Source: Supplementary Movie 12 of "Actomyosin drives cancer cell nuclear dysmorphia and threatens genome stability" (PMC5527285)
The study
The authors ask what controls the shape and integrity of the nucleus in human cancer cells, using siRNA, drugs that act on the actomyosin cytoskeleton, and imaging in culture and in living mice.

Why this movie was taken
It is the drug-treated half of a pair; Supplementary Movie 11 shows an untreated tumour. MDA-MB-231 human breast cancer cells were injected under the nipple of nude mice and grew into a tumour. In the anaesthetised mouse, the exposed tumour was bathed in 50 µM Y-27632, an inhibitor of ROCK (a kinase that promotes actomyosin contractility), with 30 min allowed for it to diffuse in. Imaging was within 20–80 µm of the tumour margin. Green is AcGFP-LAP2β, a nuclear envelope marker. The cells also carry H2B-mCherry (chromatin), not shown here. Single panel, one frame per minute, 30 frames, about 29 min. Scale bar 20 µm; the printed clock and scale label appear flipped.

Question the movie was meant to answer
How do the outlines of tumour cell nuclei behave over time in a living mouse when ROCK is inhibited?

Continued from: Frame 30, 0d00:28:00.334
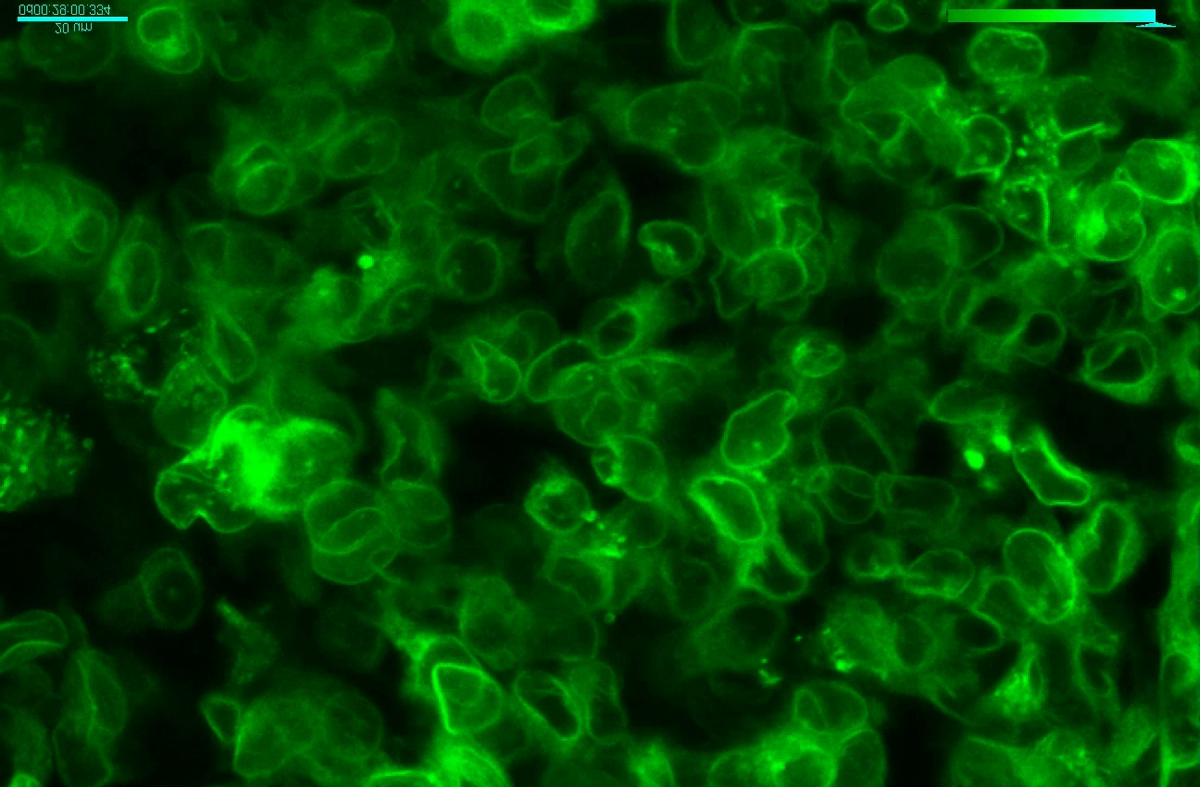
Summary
LAP2β outlines each tumour nucleus, whose shape reflects the balance between a resisting lamina and chromatin and forces from actomyosin, neighbours and matrix. Y-27632 should weaken ROCK-driven contraction, and had 30 minutes to act before imaging. From one minute to the next most nuclei kept their form. Over the half hour the view changed mainly by slow drift shared by many unrelated cells, faster at 9–10 and 22–26 minutes. The bean-shaped nucleus beside the dark gap stayed bent, its indentation perhaps slightly deeper after 9–11 minutes. Its creased neighbour kept an internal line while the slit beside it widened, and the smooth oval stayed smooth.

Looking back adds support for depth movement. A notched nucleus right of the central group is clear at 0, nearly lost by 15, and back with a similar outline from 23 minutes. The small pointed nucleus above the centre becomes rounder and sharper-rimmed in the middle of the movie and resembles its opening view again at the end. A faint oval beside the rectangular nucleus is also present early, then mostly lost, then complete again. These shapes lasted out of view rather than being remade. The return is local: most of the field keeps moving away from its opening view, so the tissue probably shifted or tilted unevenly. No envelope visibly ruptured.

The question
With ROCK inhibited, most nuclear outlines in the living tumour appear steady: smooth or bent, they largely hold their shape, with little minute-to-minute fluctuation apart from shared shifts. The quiet intervals at 10–15, 18–22 and 26–29 minutes show this best, along with the bean-shaped nucleus at 0, 15 and 29. One nucleus in the dense cluster changed far more than its neighbours, from oval to kidney-shaped to angular, and may be a real exception.

The movie answers the question partly. In the untreated partner movie, several neighbouring nuclei change strongly and at their own times, one twisting from a blunt wedge into linked lobes while nearby nuclei keep their form. Such conspicuous individual remodelling is rarer here, which is the direction expected if ROCK activity drives it. But this is one field of each, the untreated one is sparser, and a single plane cannot fully separate depth shifts from slow deformation. Repeated, quantified comparison and confirmation that myosin activity fell are needed.

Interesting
First, irregular shapes persist despite the inhibitor. The bean-shaped nucleus borders a dark gap that may be a vessel or matrix, so confinement or a set lamina could hold its bend. I am confident of the persistence, unsure of the cause. Labelling vessels and collagen, staining lamin A/C, and freeing cells from the tissue would test it.

Second, several nuclei carry internal LAP2β lines or folds, including the pointed nucleus at 0 and 29 minutes. These could be envelope invaginations, or overlapping nuclei in some cases. Confidence is moderate; z-stacks with the H2B channel or electron microscopy would decide.

Third, some cells hold reporter-bright granules. One at the tissue edge stays granular throughout, while the cell beside the bean-shaped nucleus shows many clumps at 0 but mainly two bright bodies by 23–29 minutes. They may be dying tumour cells or phagocytes containing debris, and depth shift could explain the loss. Confidence is low; macrophage and caspase markers with volumetric imaging would distinguish these.

